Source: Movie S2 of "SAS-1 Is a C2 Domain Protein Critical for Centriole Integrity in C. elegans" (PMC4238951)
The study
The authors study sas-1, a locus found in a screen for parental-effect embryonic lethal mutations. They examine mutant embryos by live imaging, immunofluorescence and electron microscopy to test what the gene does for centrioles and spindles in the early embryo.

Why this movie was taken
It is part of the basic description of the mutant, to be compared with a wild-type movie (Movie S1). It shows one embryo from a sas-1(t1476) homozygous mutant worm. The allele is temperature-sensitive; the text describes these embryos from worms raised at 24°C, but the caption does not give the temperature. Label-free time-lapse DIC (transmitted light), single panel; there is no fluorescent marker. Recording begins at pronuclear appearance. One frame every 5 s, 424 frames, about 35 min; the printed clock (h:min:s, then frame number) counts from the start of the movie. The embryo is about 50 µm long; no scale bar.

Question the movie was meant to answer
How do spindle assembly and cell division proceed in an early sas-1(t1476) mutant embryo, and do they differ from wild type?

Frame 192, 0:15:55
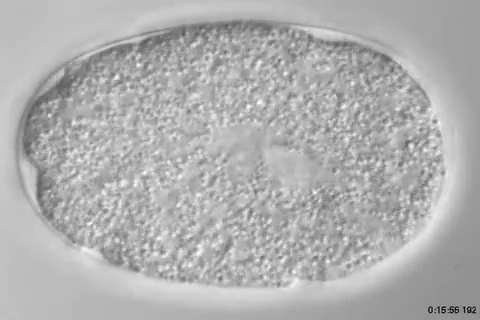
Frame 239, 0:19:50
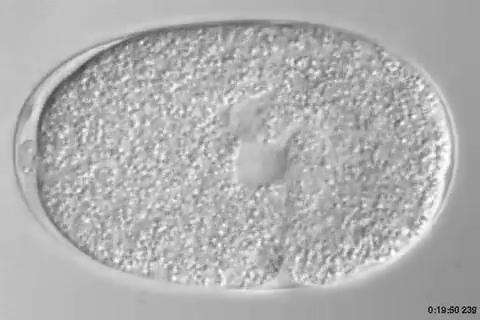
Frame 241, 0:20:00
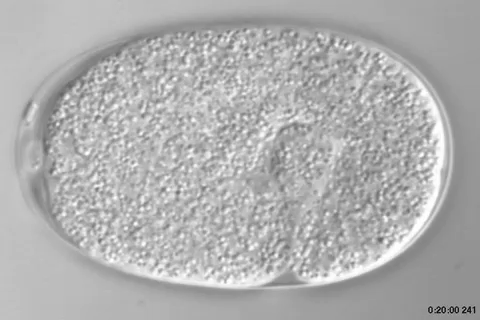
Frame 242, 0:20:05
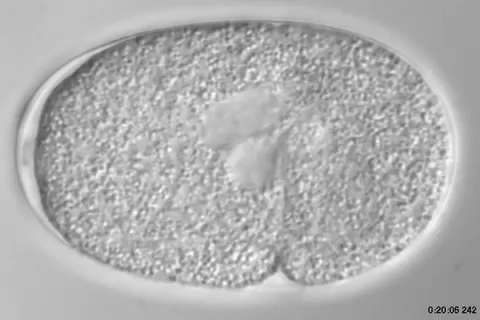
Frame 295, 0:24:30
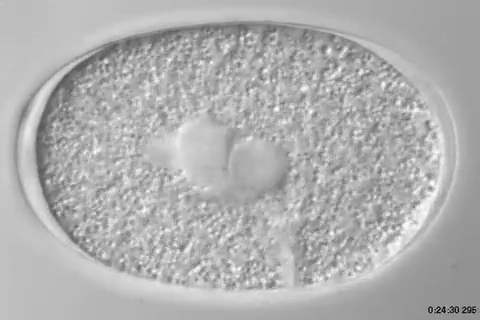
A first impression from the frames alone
A furrow cuts off nucleus-free cytoplasm on the chromosome side of a lone aster, then opens in reverse order. Seen: the furrow enters from one flank (from 16:35), the opposite flank joins only around 20:50, and a line spans the visible width by 22:20. The later side fades first, and the earlier side lasts past 25:10. Both nuclei stay anterior. Established: monopolar cytokinesis, with a furrow on the chromosome side of a single aster, is known in cultured cells. Inference: similar geometry may operate here, and the older membrane may be more stable because it gathered more anillin or septin, or adhered longer. The last-formed, first-lost order is not explained by a missing midzone alone.

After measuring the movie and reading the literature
Late one-sided membrane partition forms, then opens
In two worm embryos whose first spindle seems to have only one pole, a membrane furrow appeared to cut the cell across and then opened again, with the shorter, later side disappearing first; why is untested.

What could not be tested comes first: closure needs a z-stack, and any cause needs markers and retraction rates. None is available, so mechanism below is inference.

After a first mitosis with one spindle pole, the sas-1 zygote in Movie S2 still tries to divide. A furrow enters from the lower flank at about frames 194-200 and becomes a long lip pointing beyond the chromosome region. The upper flank indents only at 248-252, and by 266-274 a line spans the visible width with both nuclei anterior. The upper notch is gone by 278; the remaining lip shortens toward its flank of origin, leaving a stub at 302-305. The line filter agrees at frames 280-286 (upper 0.15-0.23, lower 1.00-0.76) but not at 292 (0.14 and 0.12), and it misses parts of the lower lip earlier. The late order therefore rests on the zoomed images. Focus jumps precede opening, and a nucleus later straddles the former plane, so the opening is physical.

In S5 a partition looks complete, but a nucleus bulges on both sides and slips through; the short, later lower lip fades before the long upper one. The filter shows this only modestly. In S3 the lips never meet, and the longer outlasts the shorter, with unclear onset order and the nucleus-free side anterior. S4 is one-sided. S8 keeps its partition to the end. Wild type divides normally. The later side went first in 2 of 2 partitions that spanned the cell and opened, among 5 mutant/RNAi embryos.

My best guess is that unilateral ingression, normal in this zygote (PMC12013513), meets off-centre and is never sealed; the gap widens and the shorter lip runs out first. The first reader's idea, that older membrane is more stable, is not excluded, because age and length go together in S2 and S5. A lower-right notch in S5 that formed early but vanished early speaks against it, weakly, because focus also changed. Placement on the chromosome side is supported in one embryo, S2.

The source passages and Fig. 1 score spindle polarity and do not describe this furrow; other figures were not opened. Deep furrows that regress in worm zygotes, and monopolar furrowing in cultured cells, are known. What remains new is a side order in two embryos, of modest interest. Membrane and NMY-2 z-stacks scoring lip length, gap position and order of loss would separate geometry from membrane age.

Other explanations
1. Older membrane is more stable (anillin/septin or adhesion), the first reader's idea. For: order in 2 of 2 opened partitions (S2, S5). Against: age is confounded with length; no marker. In S5 a lower-right notch that began about when the upper one did (124-130) is gone by about 204, though a focal change near 184-190 makes this ambiguous. About 15%.
2. The partition truly closed, then ruptured or fused open on the late side. For: full-width lines in S2, S5. Against: no sealed stage demonstrated; a nucleus slips through in S5. About 17%.
3. Rolling or focus change sets the apparent order. For: posterior edge shading changes after about 286, and sharpness near the partition falls to 10.9 at frame 300. Against: notches vanish, and nucleus and spindle cross the plane. About 13% for the order; very unlikely for the opening.

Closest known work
Nearest: PMC12013513 (opened by passages): unilateral furrowing in the normal one-cell zygote, leading and lagging edges, roles for anillin and septins. Same: one side first, same cell. Different: bipolar; no regression order in the passages read.
PMC7401816 (opened by passages): cyk-4 zygote furrows deepen past 50% then regress late. Same: deep furrow that fails. Different: bipolar; no order by side seen.
PMC5797227 (opened by passages): drug-induced monopolar cytokinesis in HeLa cells. Same: furrow with one pole. Different system.
PMC9799973: ECT-2 asymmetry and centrosomes; the search terms found nothing on monopolar furrows. PMC10627822: enucleated worm embryos fail cytokinesis. PMC9016623 (abstract only): unilateral furrows in multinucleate Dictyostelium.
From memory, unchecked: zyg-1 monopolar worm embryos with biased cortical myosin and failed furrows.
Left as new: only the side order of opening in a monopolar zygote, in 2 embryos.

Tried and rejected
Duplicated frames: none found. Focal drift as the cause of opening: rejected by nucleus and spindle crossing the plane. Nucleus-free part always posterior: rejected, since in S3 it is anterior. The line filter as a full record of both sides: only partly usable; it misses shallow notches and parts of the visible S2 lip, though it finds the strong S5 upper partition (0.68-1.00 of upper rows at 182-278). Lip retraction rates were not measured in both lips, so the geometric explanation was not tested.

